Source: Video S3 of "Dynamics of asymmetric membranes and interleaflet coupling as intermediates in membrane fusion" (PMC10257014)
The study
The authors mix two kinds of cell-free giant unilamellar vesicles (GUVs), add 30 nm silica nanoparticles (25 µg/mL) previously used to promote fusion of DOPC vesicles, and film at room temperature how the membranes and their lipids behave. One kind is DOPC, a liquid-disordered (Ld) membrane; the other is DPPC:cholesterol 7:3, a liquid-ordered (Lo) membrane.

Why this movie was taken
It is one of the real-time confocal recordings of a DOPC GUV and a DPPC:cholesterol GUV in contact. Red is Rh-DOPE, a lipid dye that prefers Ld membrane and is loaded in the DOPC GUV; cyan is naphthopyrene, a dye that prefers Lo membrane and is loaded in the DPPC:cholesterol GUV. The nanoparticles are not labelled. Single merged panel; 71 frames, clock 0 to 21.111 (no unit printed; seconds, from the stated 3.33 Hz frame rate), about 0.3 s apart. Scale bar 10 µm. The video number is inferred from file order and the clock.

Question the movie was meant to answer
How, if at all, do the two dyes and the shapes of the membranes change over time, at the contact region and elsewhere?

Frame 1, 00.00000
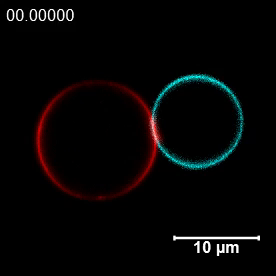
Two protein-free vesicles, each a single closed membrane around water, are touching. The larger, about 13.5 µm across, is DOPC, whose kinked unsaturated chains pack loosely into a fluid Ld bilayer. The smaller, just over 10 µm, is DPPC:cholesterol, whose saturated chains are straightened and packed by the sterol into a thicker, stiffer Lo bilayer. Bilayers normally resist merging because hydration and bending costs keep them apart. The unlabelled silica particles could adhere to both surfaces, bridge them and add tension. The experiment asks whether contact stays at adhesion or proceeds to hemifusion (outer leaflets joined) or full fusion, and whether lipids then mix or stay sorted by phase.

At clock zero the vesicles are already tightly apposed along a patch of roughly 3.5 µm, where the two dyes overlap. Naphthopyrene there is as bright as on the Lo wall opposite, so the Lo bilayer still seems complete. Rh-DOPE is about 1.8 times as bright as the far DOPC wall and reaches slightly into the Lo vesicle's side as a small bulge. The patch thus holds more than one DOPC bilayer's worth of dye: probably a fold or bud of DOPC pressed against its neighbour, though an early Ld patch in a joined membrane is possible. Elsewhere each dye stays on its own vesicle, both outlines are nearly round and both lumens are dark, so no widespread lipid mixing is visible. The uneven brightness around each rim probably reflects dye orientation relative to polarized excitation, not lipid domains.

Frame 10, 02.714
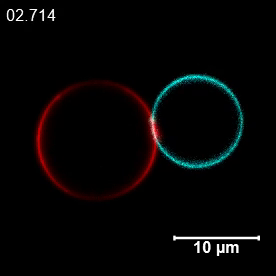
The two vesicles hold a stable, local contact over these 2.7 seconds, with no clear step towards wider mixing. The shared patch stays about 3.6 µm long, both outlines remain round, and each dye is still confined to its own vesicle outside the contact. The small Rh-DOPE bulge on the Lo side persists, shifting and varying only about as much as it flickers between frames. That persistence makes a passing membrane undulation less likely, but still fits either an Ld patch in a joined membrane or DOPC membrane held against its neighbour. The one small change is at the patch's upper edge, where a naphthopyrene-bright spot strengthens by about 15% after 0.9, perhaps Lo membrane gathering at the rim of the contact.

The lack of spread is informative but not decisive. Lipids in fluid bilayers typically diffuse several micrometres in this time, so freely miscible, connected membranes should show dye moving out of the contact. Either the bilayers are only adhered, probably helped by silica bridges, or they are connected and the phase preferences of the dyes hold them back. Naphthopyrene within the patch stays at the full level of the Lo wall and Rh-DOPE stays nearly doubled. That favours adhesion, because replacing the Lo outer leaflet with DOPC should lower naphthopyrene there, but a joined spot too small to resolve would escape notice.

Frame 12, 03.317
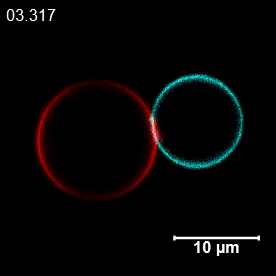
The two vesicles do not visibly change over these 0.6 seconds. The contact patch keeps its length, Rh-DOPE and naphthopyrene stay on their own membranes beyond it, and the small Rh-DOPE bulge on the Lo side varies no more than its usual flicker.

The steady patch length and round outlines suggest that the junction is close to mechanical balance on this timescale: whatever attraction holds the membranes together, probably including silica bridging, is offset by the tension that would have to be overcome to flatten more membrane into the contact. A junction held this way can sit in a waiting state, since joining the outer leaflets is a rare, local event that need not show as gradual growth beforehand. The frames still cannot tell whether such a joining has already happened within the patch.

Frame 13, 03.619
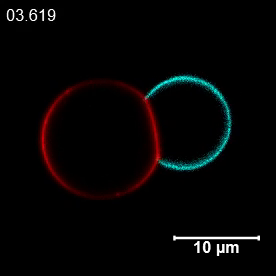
The contact abruptly gives way to what is probably hemifusion, with the outer leaflets joined. Within one 0.3 s interval, the shared wall expands from about 3.6 to 6.5–7 µm and the vesicles draw together. Naphthopyrene disappears from this wall, leaving a continuous Rh-DOPE-labelled septum that meets the Lo membrane at two sharp junctions. Adhesion alone should leave both bilayers, and both dyes, in the contact. Dye orientation is an unlikely cause, since naphthopyrene remains visible on the Lo vesicle's similarly oriented far side. There and around the rest of the Lo wall it brightens by roughly 10–35% in the same step, so Lo membrane was probably swept out of the contact and crowded into the remaining wall. Sliding of the sheet would explain the speed better than diffusion, which is slow in Lo membrane.

The septum is therefore probably a single, Ld-rich wall, widened by membrane tension, which in other work favours diaphragm expansion [PMC7615193]. A classical diaphragm would keep one inner leaflet from each vesicle, with some naphthopyrene and about half the DOPC wall's Rh-DOPE; instead its Rh-DOPE matches the far DOPC wall. Lo lipids may thus have been displaced from both leaflets; local rupture of the Lo wall, sealed by DOPC, is an alternative. Both compartments keep their volumes within about 5%, arguing against full fusion. Neither dye visibly spreads beyond the junctions, consistent with Ld/Lo sorting. The earlier Rh-DOPE bulge is no longer distinct.

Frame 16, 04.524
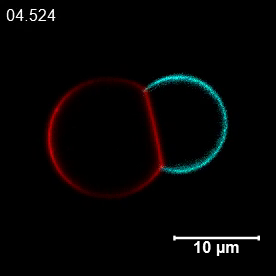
The joined vesicles are relaxing towards a mechanical balance by widening the septum between them. The two Ld/Lo junctions move apart from about 7 to 9 µm at roughly 2 µm/s, and the far walls draw closer. Membrane tension probably pulls the septum rim outwards, slowed by viscous drag and opposed by line tension at the phase boundary. The septum also straightens from its bow into the Lo vesicle, suggesting that the two lumens are nearing equal pressure.

The septum stays continuous and Rh-DOPE-labelled, without visible naphthopyrene. As it widens, its Rh-DOPE thins from about the same as the similarly oriented far DOPC wall to about 0.84 of it, so the membrane being added is probably poorer in dye. One DOPC leaflet should give roughly half that signal, so a classical hemifusion diaphragm remains a poor fit, and a mostly DOPC bilayer closing off an opened Lo vesicle fits better, diluted by membrane whose source is unseen. The outer DOPC wall plus the septum keeps the area of the original DOPC sphere, as such a bilayer would. Area alone does not decide, because a diaphragm that keeps the DOPC inner leaflet closed would do the same. Both dyes still stop at the junctions, so lipids remain sorted, and full fusion has not visibly occurred.

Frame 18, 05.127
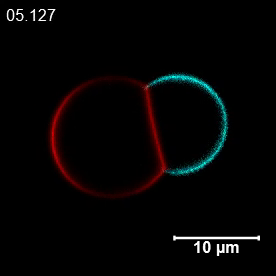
The joined vesicles keep relaxing, now more slowly. The septum lengthens by about 0.7 µm in 0.6 s, roughly 1 µm/s compared with about 2 µm/s in the preceding interval. The far DOPC wall moves about 0.4 µm towards the septum while the far Lo wall stays nearly in place. DOPC membrane is therefore probably still flowing into the septum as its rim is drawn outwards, and the slowing suggests that tensions at the junctions are approaching balance.

The septum has passed from nearly straight to a very slight bow, about 0.2 µm, towards the DOPC side. This hints that the smaller Lo compartment now has marginally higher pressure, as a more curved compartment can.

Rh-DOPE stays continuous across the septum, now at about 0.8 of the far DOPC wall, and both dyes still meet only at the junctions. The two compartments keep nearly their original volumes. The lipids thus remain sorted and the lumens separated. The dye level lies between one leaflet and a full DOPC bilayer, so it does not settle whether the septum is a diluted bilayer or a hemifusion diaphragm.

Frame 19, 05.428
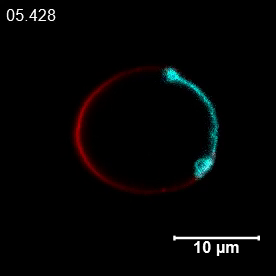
The septum has failed within one 0.3 s interval, most likely completing full fusion into a single vesicle with one lumen. No Rh-DOPE wall crosses the interior, and the outline has shortened from about 20 to 17 µm as the far walls moved inward. The Lo vesicle could instead have collapsed onto an intact DOPC vesicle, but Rh-DOPE should then lie beneath the Lo arc, where almost none is visible. The outline's mean diameter, about 15 µm, is also close to the 15.2 µm sphere that both lumens together would fill. Merging of contents is inferred, since the lumens are unlabelled.

The pooled volume needs less membrane, leaving a surplus. The Lo arc has shortened to roughly half its length and become wavy, while naphthopyrene-rich bodies now sit at both Ld/Lo junctions. The lower one, partly hollow, projects into the lumen, and Rh-DOPE continues for about 3 µm along its outer side, so it hangs beneath the Ld wall. These are probably folds or buds of stiff Lo membrane, while septal DOPC probably retracted into the Ld wall.

Rh-DOPE and naphthopyrene remain largely separate, so topological fusion has not brought visible lipid mixing. The earlier slowing was a pause, not a final balance.

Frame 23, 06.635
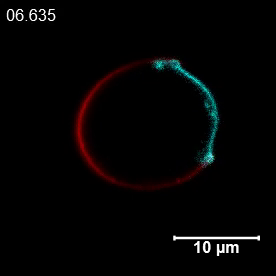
The fused vesicle keeps its single lumen and phase-separated wall while its surplus Lo membrane rearranges over 1.2 s. No septum re-forms and no continuous Rh-DOPE layer appears beneath the Lo arc, which supports full fusion. At the upper junction, the naphthopyrene-rich body stretches along the boundary and resolves into two lobes. Faint Rh-DOPE follows their outer side, so they are probably Lo folds or buds hanging inward beneath a continuous Ld wall. The lower body loses its hollow profile and shrinks to a compact spot with lumenal haze; it may be unfolding or rotating out of focus.

The Lo arc keeps roughly its length but stays uneven, with a small inward bump midway, suggesting slack membrane under low tension. The phase boundary is not turning steadily yet: the lower Ld edge first draws back along the wall by 1–2 µm and then begins to return, while the upper body's outer lobe slides outward over the Ld side. The two junctions are therefore probably still relaxing separately, as their bodies pull on the boundary. The overall size barely changes, so the abrupt shrinkage is over. The dyes overlap only locally at the junctions, with no visible wider mixing.

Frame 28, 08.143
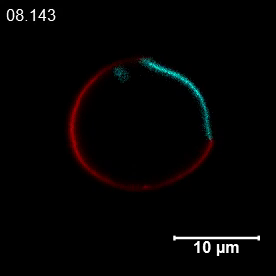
The fused vesicle is smoothing its wall and clearing surplus Lo membrane from the Ld/Lo boundary. The lower naphthopyrene-rich body shrinks into the Lo edge within about 0.3 s, while a naphthopyrene speck stays behind on the Ld wall, 2–3 µm from the junction, until about 7.5 and is then gone. The upper junction's inner lobe flattens into the Lo arc. The outer lobe fades, then a rounded body about 1.7 µm wide appears in the lumen just beneath the Ld wall. This is probably the same lobe leaving and re-entering focus, either as an internalized Lo vesicle or as a bud on an unseen tether. Reabsorption of most of the lower body is plausible but unproven, since it too may have left the focal plane; the speck suggests that a little Lo membrane was pinched off from it.

The Lo arc loses its bump and is about 12–13 µm long, but dips inward near the upper junction and meets the Ld wall at a kink below. Line tension may pinch the boundary while the stiff Lo membrane remains slack. Both junctions now turn together by nearly 20°, about 2.5 µm along the wall, so the whole phase boundary is probably rotating with the vesicle. The two dyes remain sharply sorted.

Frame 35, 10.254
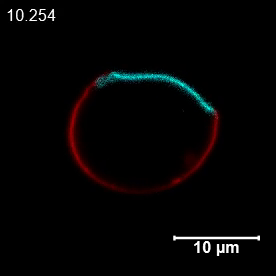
The fused vesicle is drawing its remaining Lo body back to the phase boundary while the stiff Lo cap flattens. The lumenal body fades until about 8.75, then reappears as a small hollow ring touching the upper junction. By 10.254 it lies between the Lo edge and the Ld wall, where the dyes locally overlap. Its hollow profile and contact with the Lo edge favour an attached Lo bud over a free internal vesicle, though a docked vesicle remains possible. It has not visibly merged into the Lo arc.

The Lo arc keeps its roughly 13 µm length but bulges less, and both its ends meet the Ld wall at kinks, as expected if line tension bends the boundary while low tension leaves the Lo membrane slack. The junctions rotate another 3–4 µm in the same sense, nearly all of it before about 9.4.

A faint Rh-DOPE haze persists inside the lower Ld wall from about 9.3, probably an out-of-focus Ld fold or small vesicle, possibly a septal remnant. Beyond the junctions, the lipids remain sorted.

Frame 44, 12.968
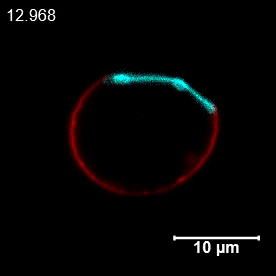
The fused vesicle is gathering surplus Lo membrane into compact bodies on the cap, rather than smoothing it away. At the upper junction, the pale hollow body shrinks and fades while a naphthopyrene-bright swelling about 2 µm long grows on the adjoining Lo edge from about 11.2. The bud may be folding back against the cap, though loss of focus could also explain its fading.

From about 12.1, a second swelling forms midway along the cap and protrudes slightly into the lumen. There the smooth bend sharpens into a corner between two straighter stretches. Line tension at an Ld/Lo edge does not readily explain this corner, since no Rh-DOPE is visible there; a fold or bud in slack, stiff Lo membrane is more likely. Cholesterol leaking into DOPC could stiffen the cap further, but neither dye reports this.

The earlier rotation has largely stalled: the lower junction barely moves and the upper shifts about 1 µm. The Rh-DOPE haze briefly sharpens near 11.2 and blurs again, as a body crossing the focal plane would. A small Rh-DOPE bead also appears on the lower Ld wall from about 11.2, flickering in strength, so the Ld side probably holds some extra membrane too. The lipids stay sorted.

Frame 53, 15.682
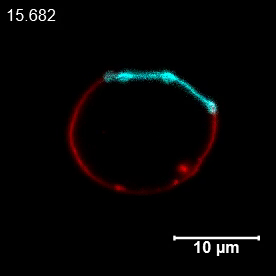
The fused vesicle now clearly stores surplus membrane on its Ld side too. The Rh-DOPE haze resolves by 13.9 into a compact body just over 1 µm wide, close beneath the lower Ld wall. It stays there, then dims slightly. This rapid sharpening probably reflects movement into focus; a DOPC bud or small internal vesicle fits, and the wall's nearby flattening suggests low tension. The body could be a septal remnant, so retraction of the septum into the wall may have been incomplete, though its origin cannot be traced. Two smaller Rh-DOPE beads now persist on the Ld wall, one beside this body and one on the far side of the vesicle's lower pole, the latter two to three times as bright as the wall around it. They are probably small Ld buds or folds.

The Lo cap keeps its roughly 13 µm length, but its mid-cap corner and swelling move towards the upper junction, narrowing the gap between the swellings from about 7 to 5 µm. The corner is therefore mobile, probably a sliding fold or bud. The pale upper body returns at about 14.5 after nearly vanishing, supporting loss of focus over absorption. Dyes overlap in compact bodies at both junctions, but elsewhere the lipids remain sorted.

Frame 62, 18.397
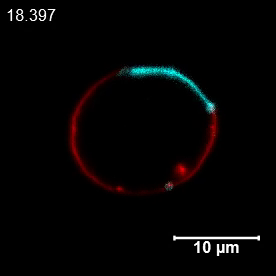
The Lo cap is unbending its fold, so the fused vesicle becomes rounder. The mid-cap corner stays sharp until about 16.9, then opens over roughly 1 s into a smooth outward curve, and its naphthopyrene-bright swelling spreads into an even band. Since no separate body is left there in the focal plane, a shallow fold now seems likelier than a closed bud. Its opening probably reflects slow relaxation of stiff, viscous Lo membrane, although turning of the fold out of focus is possible.

The pale upper body forms a clear ring at about 16.3, then fades. The cap section shortens by about 1 µm as the upper boundary moves inward, which could reflect a drifting boundary rather than lost Lo area.

From about 16.3, a roughly 1 µm body carrying both dyes' signals appears on the lower Ld wall and persists. It could be a small Lo-containing bud or vesicle entering focus; scattering from a silica aggregate is another possibility. The surrounding Ld wall gains no visible naphthopyrene, so the bulk lipids remain sorted.

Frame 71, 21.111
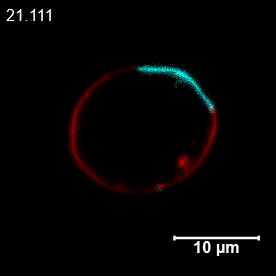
The fused vesicle ends the recording as one compartment with two coexisting membrane phases, still reshaping its Lo cap. The cap stays smoothly rounded until about 20.5, then in the final frame a mid-cap corner returns, with a faint naphthopyrene haze beneath it in the lumen and a flatter stretch towards the lower junction. The earlier opening may therefore not have been lasting relaxation: the fold either reopens and closes in slack membrane or turns in and out of focus.

The cap section shortens by about another 1 µm, to roughly 10.5 µm, because its upper end recedes while the lower junction stays put. The pale upper body is no longer visible, so the boundary may be turning out of the imaged section rather than losing Lo area. The Rh-DOPE-rich body moves a few tenths of a micrometre away from the Ld wall. The two-dye speck separates at about 19.6 into a naphthopyrene-rich body beside a Rh-DOPE bead, then almost loses its naphthopyrene at 20.5–20.8 before it returns. A small Lo vesicle or bud passing through focus next to an Ld bead would explain this.

About 16 s after septum failure, typical Ld diffusion would carry Rh-DOPE across much of the vesicle, yet both dyes stay sorted beyond the junctions. Phase preference, rather than slow transport, probably maintains this separation; unlabelled cholesterol could still redistribute unseen.

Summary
A fluid Ld DOPC vesicle and a stiffer Lo DPPC:cholesterol vesicle, with no proteins, fuse in two abrupt steps. From 0 to about 3.3 they only hold a stable contact of about 3.6 µm, probably helped by unlabelled silica; naphthopyrene there is undiminished, which favours adhesion. By 3.619 the contact has become a wider septum carrying Rh-DOPE but no visible naphthopyrene, while naphthopyrene brightens on the remaining Lo wall. This could be hemifusion with Lo lipids displaced, or DOPC bilayer sealing an opened Lo vesicle. Tension probably widens the septum to 9–10 µm by 5.127, while both compartments keep their volumes within about 5%. By 5.428 the septum has gone, most likely leaving one lumen. The fused outline, about 15 µm in mean diameter, is close to the 15.2 µm sphere expected from pooling both volumes, which favours full fusion over Lo collapse. One larger vesicle needs less membrane, so the surplus appears as folds or buds at the junctions and along the Lo cap, and later as beads on the Ld wall. These keep rearranging until 21.111, while the wall stays divided into Ld and Lo regions.

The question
The movie answers this clearly for dyes and shapes, and partly for mechanism. The dyes overlap at the first contact (0 to 3.317), then naphthopyrene leaves the contact as the Rh-DOPE septum forms (3.619). The septum widens until 5.127, its Rh-DOPE thinning to about 0.8 of the DOPC wall, and is lost by 5.428. Two spheres thus become one slack vesicle with an Lo cap, whose folds change through 6.635, 12.968 and 21.111. Elsewhere each dye stays on its own membrane, overlapping only at junctions and in small bodies, so fusion occurs without visible wide lipid mixing. The movie cannot show contents mixing, cholesterol exchange, the leaflet structure of the septum, or whether silica caused the fusion.

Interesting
1. The septum lacks visible naphthopyrene, and its Rh-DOPE falls from the level of the DOPC wall to about 0.8 of it as it widens. It may be a mostly DOPC bilayer rather than a diaphragm with one leaflet from each vesicle, diluted by membrane from an unseen source. In a companion recording of another pair, the septum keeps naphthopyrene, so its loss is not a general imaging effect. Confidence: moderate. Test: calibrate leaflet brightness with circularly polarized light, quench outer-leaflet dye and load a lumenal dye into each vesicle.

2. The surplus seems to be stored mainly as Lo membrane. Pooling the volumes should free roughly 20% of the total area, and the Lo arc roughly halves at septum failure as naphthopyrene-rich bodies appear; similar bodies form in a companion recording of fusion. Stiff Lo membrane may fold or bud rather than reabsorb quickly. Confidence: moderate, since one section can miss area. Test: fast 3D imaging, varying osmotic tension.

3. Rh-DOPE-rich bodies and beads, and a naphthopyrene-rich body beside one bead, appear late on or near the Ld wall. They may be septal remnants, shed buds or silica-bound lipid. Confidence: low, because focus drift could reveal them. Test: labelled silica, 3D tracking, and photobleaching to check for connection to the wall.

